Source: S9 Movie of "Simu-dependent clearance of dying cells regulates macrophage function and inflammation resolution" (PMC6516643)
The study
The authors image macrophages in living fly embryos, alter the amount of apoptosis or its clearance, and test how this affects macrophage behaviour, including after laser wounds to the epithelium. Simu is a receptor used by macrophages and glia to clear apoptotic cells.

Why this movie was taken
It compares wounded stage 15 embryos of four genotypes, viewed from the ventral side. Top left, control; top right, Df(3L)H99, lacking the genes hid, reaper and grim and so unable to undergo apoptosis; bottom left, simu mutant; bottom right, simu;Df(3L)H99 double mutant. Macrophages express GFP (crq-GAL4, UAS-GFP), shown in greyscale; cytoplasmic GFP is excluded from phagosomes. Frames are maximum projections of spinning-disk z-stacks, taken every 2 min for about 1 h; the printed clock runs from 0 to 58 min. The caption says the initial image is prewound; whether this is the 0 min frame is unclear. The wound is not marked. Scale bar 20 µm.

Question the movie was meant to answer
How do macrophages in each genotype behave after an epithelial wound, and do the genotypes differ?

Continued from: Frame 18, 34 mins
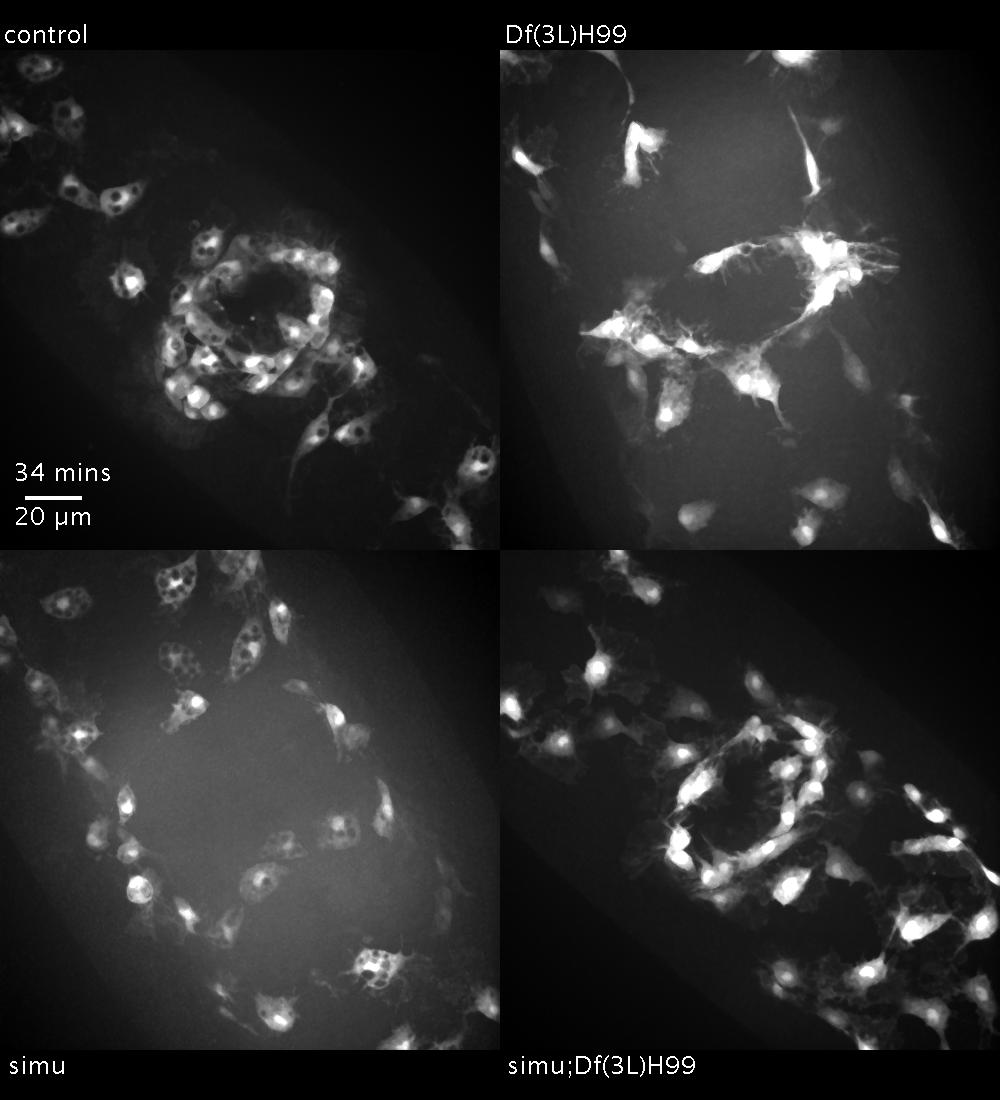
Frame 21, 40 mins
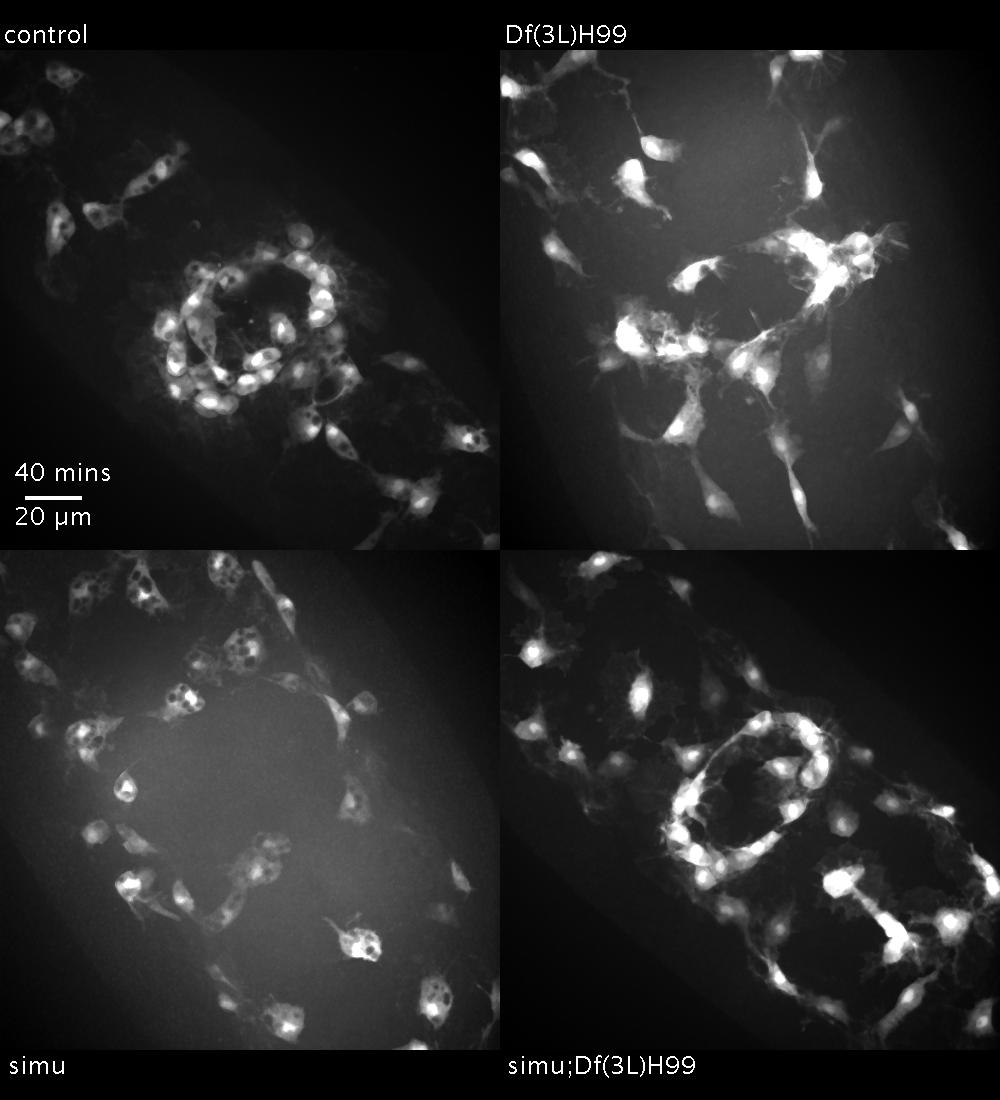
The macrophages are now maintaining the rim more than dispersing from it. The detached control cell crawls back and rejoins the flank by 40 minutes, so the wound edge probably still attracts or holds cells. Control rim cells round up into a tidier ring without clearly narrowing the opening. Just outside it, a vacuolated macrophage now has a thin loop of cytoplasm curving around a dark space more than 10 µm wide, where stragglers meet the rim. It is far larger than its other phagosomes and may be a very large particle being engulfed, or a space between cells.

In simu;H99, flank cells slide together at the lower corner, while a thin bridge spans the opposite stretch, restoring a smooth oval. The inner cell holds its place. A bright cell just outside moves about 15 µm away along a different path and joins a neighbour through a thick process, so nearness alone does not guarantee capture.

In H99, the upper cell loses its bridge, while cells below stretch into chains toward the lower arc, which suggests continued though patchy recruitment. Rounded dark spaces appear in some cells of the lateral cluster, possibly ingested debris.

The simu strand shortens as one cell moves back outward. The late inward movement was not sustained, again consistent with weak guidance in motile cells.

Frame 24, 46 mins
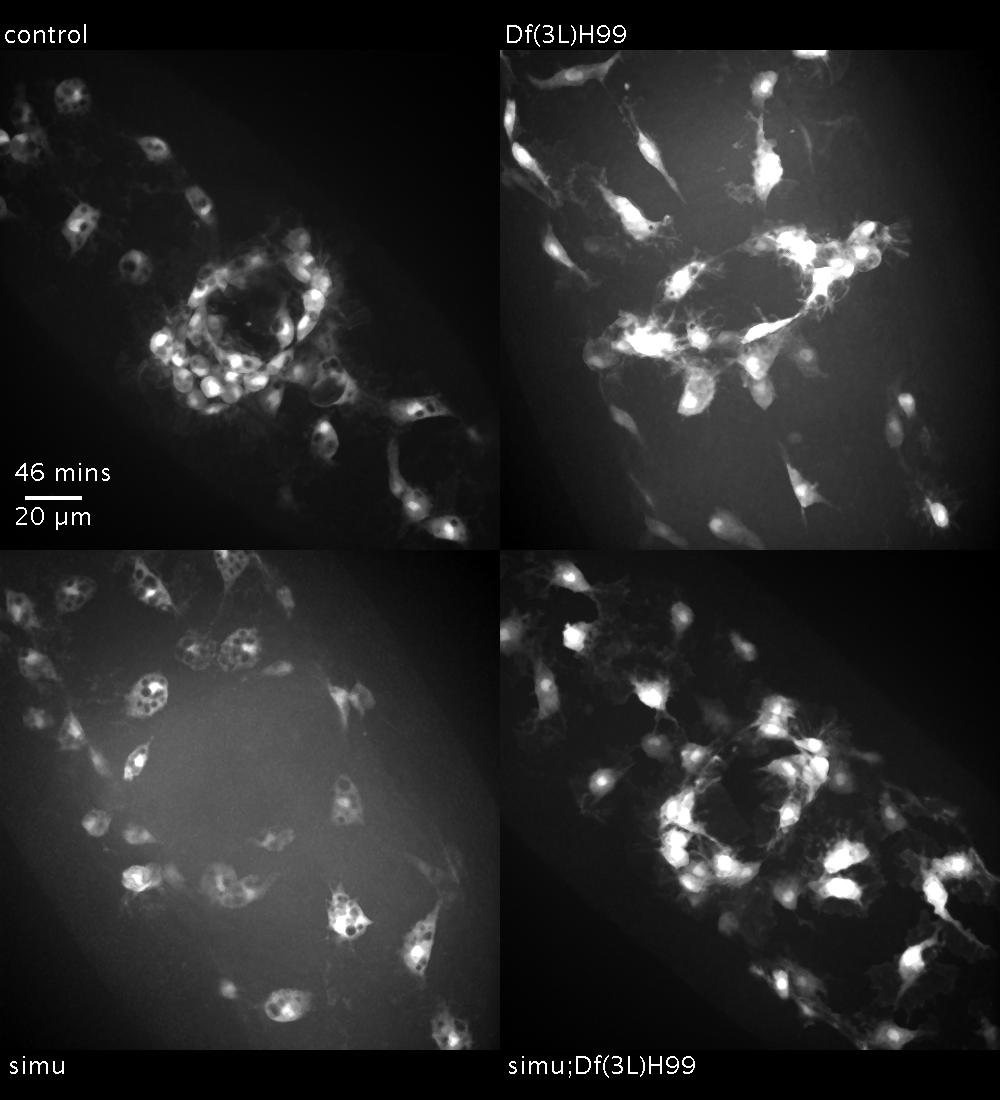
Rim macrophages are losing their smooth alignment in simu;H99, while control cells still crowd the wound. In simu;H99, the thin bridge breaks and rim cells bunch into spiky clusters, exposing gaps without an obvious change in the opening. They round up and regrip neighbours rather than leave, so cell-cell contact seems weaker than retention at the edge. The bright outer cell that had moved away turns back by several micrometres and its neighbour draws alongside, yet neither joins the rim.

In control, cells pile several deep on the lower flank and the opening looks slightly smaller. Vacuolated stragglers separate and two crawl about 20 µm toward the ring, so attraction persists.

H99 cells tighten their broken ring as one from below packs against the arc, but the other chain breaks up, leaving a cell behind. Dark spaces in some rim cells could be phagocytosed debris.

The simu strand separates. Two heavily vacuolated cells approach by 10–20 µm, while another moves outward, so vacuole load alone does not immobilise them.

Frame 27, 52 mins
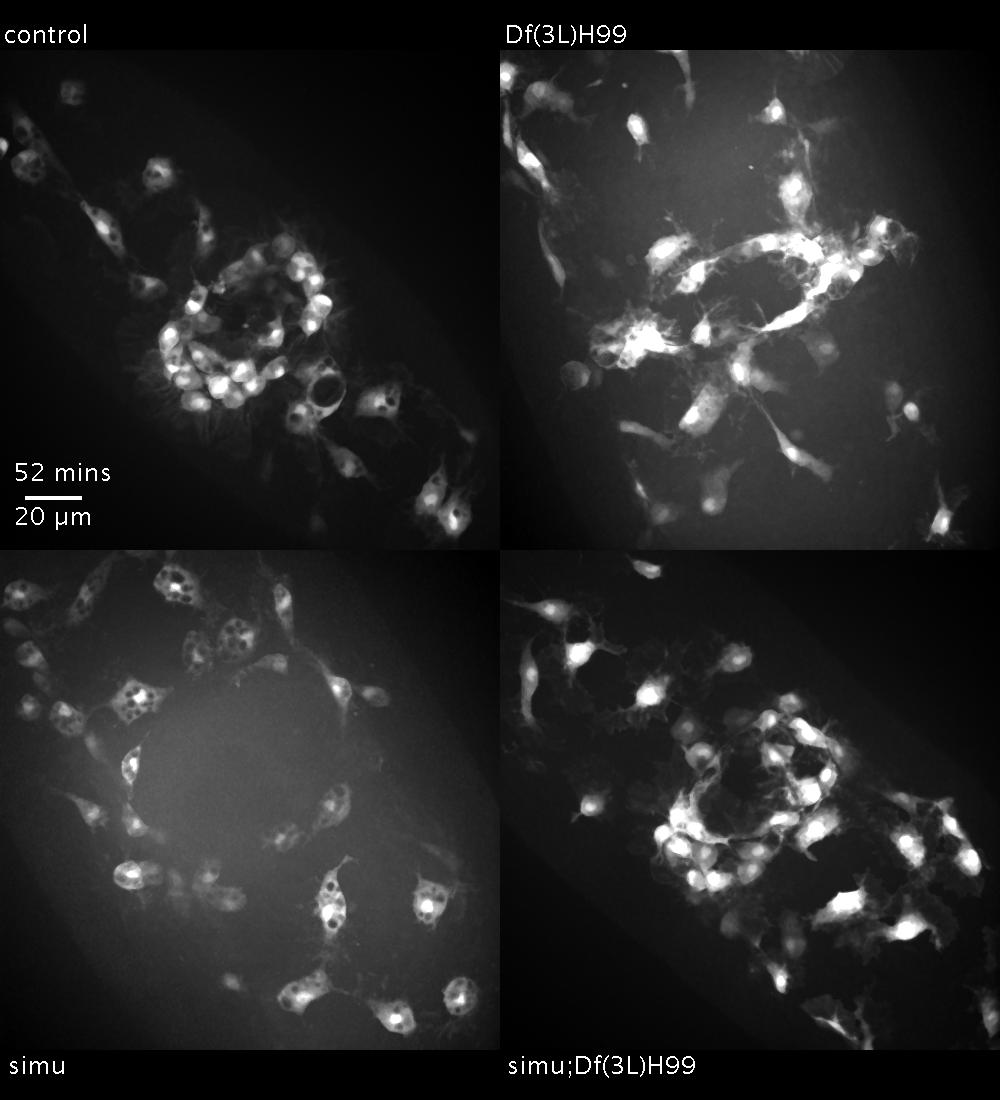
Macrophages are still being recruited and are rebuilding contacts around the wound nearly an hour in. In simu;H99, the spiky clusters realign and a thin bridge restores the oval's lower side. One of the bright outer cells crawls about 15 µm to the rim, so these cells were delayed rather than beyond capture; its partner stays outside. The inner cell keeps its place while the rim bows away from it, leaving a small loop.

H99 macrophages again span the upper gap, now with a thicker band than their earlier bridge, as one distant cell arrives after about 20 µm and another closes in. Their ring has been slow and unstable to assemble, and one side remains loose. Unprimed macrophages might respond this way, though their priming is not measured here.

In control, the packed rim holds and stragglers approach. The thin-walled dark space just outside it has rounded up and widened slightly to nearly 13 µm, with cytoplasm now closed around it, as expected for a giant phagosome, although several cells still touch it.

The simu cells keep changing shape; one vacuolated cell approaches by about 15 µm, but still none assemble into a ring, consistent with weak guidance.

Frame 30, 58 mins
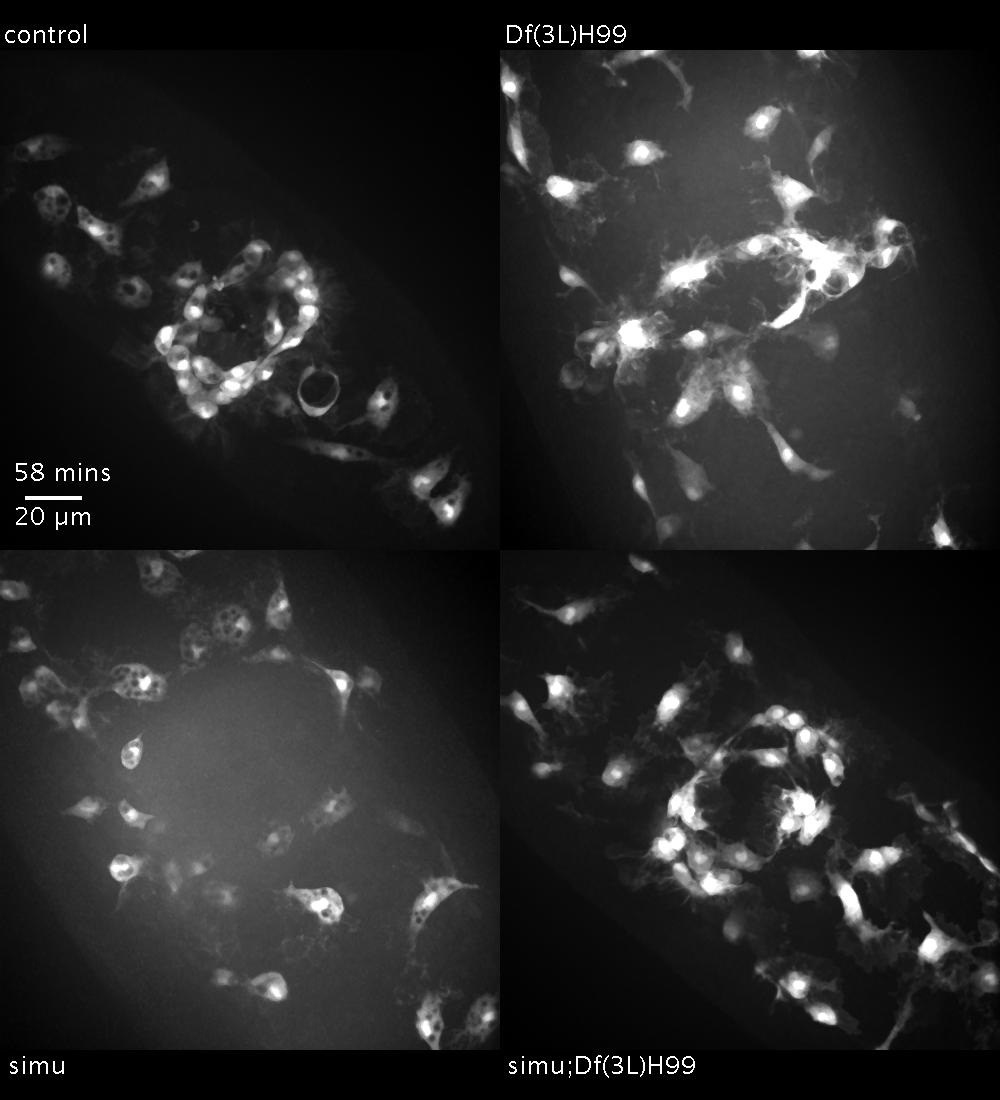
The wound response ends with macrophages retained at the rim in three genotypes, while individual contacts keep turning over. In control, the crowded lower flank thins and the ring becomes more beaded. Beside it, neighbours have parted from the dark space about 13 µm across, leaving a thin shell with one crescent of cytoplasm, which now favours a single macrophage stretched around a giant phagosome.

In simu;H99, one flank gathers into a spiky clump and opens gaps, while the inner cell flattens across the opening. Outside, two cells link by lamellae around a space, then separate, with one retreating about 10 µm; this resembles the contact repulsion known in these cells. H99 cells bunch below their still-open ring.

The simu macrophages move, some away from the cleared area, and never form a ring. Since the double mutant does, accumulated corpses probably impair wound attraction more than Simu loss itself, though one embryo each cannot prove it.

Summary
Embryonic macrophages patrol beneath the epidermis, crawling on lamellipodia and clearing dying cells. At 0 min, control and simu cells carry many GFP-excluding phagosomes, while both genotypes lacking apoptosis have mostly solid cells; all four embryos have roughly 11–15 macrophages within 60 µm of the cleared centre. By 6 min, control and simu;H99 macrophages have gathered into a ring around the inferred wound, probably guided by early damage cues such as hydrogen peroxide. They then crawl inward at about 3 µm per minute or faster, narrowing the opening from roughly 80 µm at 6 min to 50 µm at 14 min and 25–30 µm by 22–26 min, where it stalls. The rim is a set of individual cells: contacts break and re-form, stragglers keep arriving, and a control cell that left by 34 min was back by 40. H99 cells form separate arcs that close in more slowly, bridge the upper gap by about 26 min, lose the bridge by 40 and rebuild it by 52; part stays loose. The simu macrophages crawl, change partners and sometimes approach, but their clear area stays near 80 µm and no ring forms by 58 min.

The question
The movie answers this partly. By 58 min the macrophages within 40 µm of the wound centre have risen from about 3 to 21 in control, 0 to 17 in simu;H99, 2 to 10 in H99 and only 3 to 7 in simu. Similar numbers began within 60 µm, so a shortage of nearby cells does not readily explain the weak simu response or the slow H99 one. The double mutant's ring suggests that uncleared corpses, more than missing Simu, impair attraction; vacuole load itself does not, as full control cells respond. The slower H99 response could reflect missing priming by corpses: another study found that H99 macrophages failed to gather at wounds (PMC4912690). Yet H99 cells do accumulate here, and the unprimed double mutant does so fast, so priming cannot be strictly required in these embryos. The movie cannot prove this: it shows one embryo per genotype, with an unmarked wound whose size may differ. It is also inconclusive on later retention, since double-mutant rim contacts loosen after 40 min but most cells stay.

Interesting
1. A control macrophage beside the wound curves around a dark space by about 40 min and ends as a thin shell with a cytoplasmic crescent around a space about 13 µm wide (58 min). A second wounded control embryo in the same study forms a similar shell, so it is probably a recurring feature of wounds. It may hold a giant phagosome, from very large debris or phagosome fusion. I am moderately sure; a fluid-filled space is possible. Membrane, lysosome and debris markers would distinguish these.

2. Dark rounded spaces appear in some H99 rim macrophages from about 40 min, whereas simu;H99 rim cells look mostly solid. Since neither has developmental corpses, Simu might help engulf wound debris; H99 macrophages close to a wound are known to eat necrotic debris (PMC4912690). My confidence is low, because ruffles or brightness could mislead. Labelling necrotic debris and counting uptake per cell would test it.

3. The opening stops shrinking after about 22 min in control and 26 min in simu;H99, despite inward lamellipodia, and simu;H99 rim cells regrip neighbours rather than leave. The stall therefore does not depend on Simu or apoptosis. The epithelial margin or debris may anchor the cells. I am fairly sure of the stall, not its cause. Imaging epithelial and macrophage actin together, with wounds of matched size, would test it.

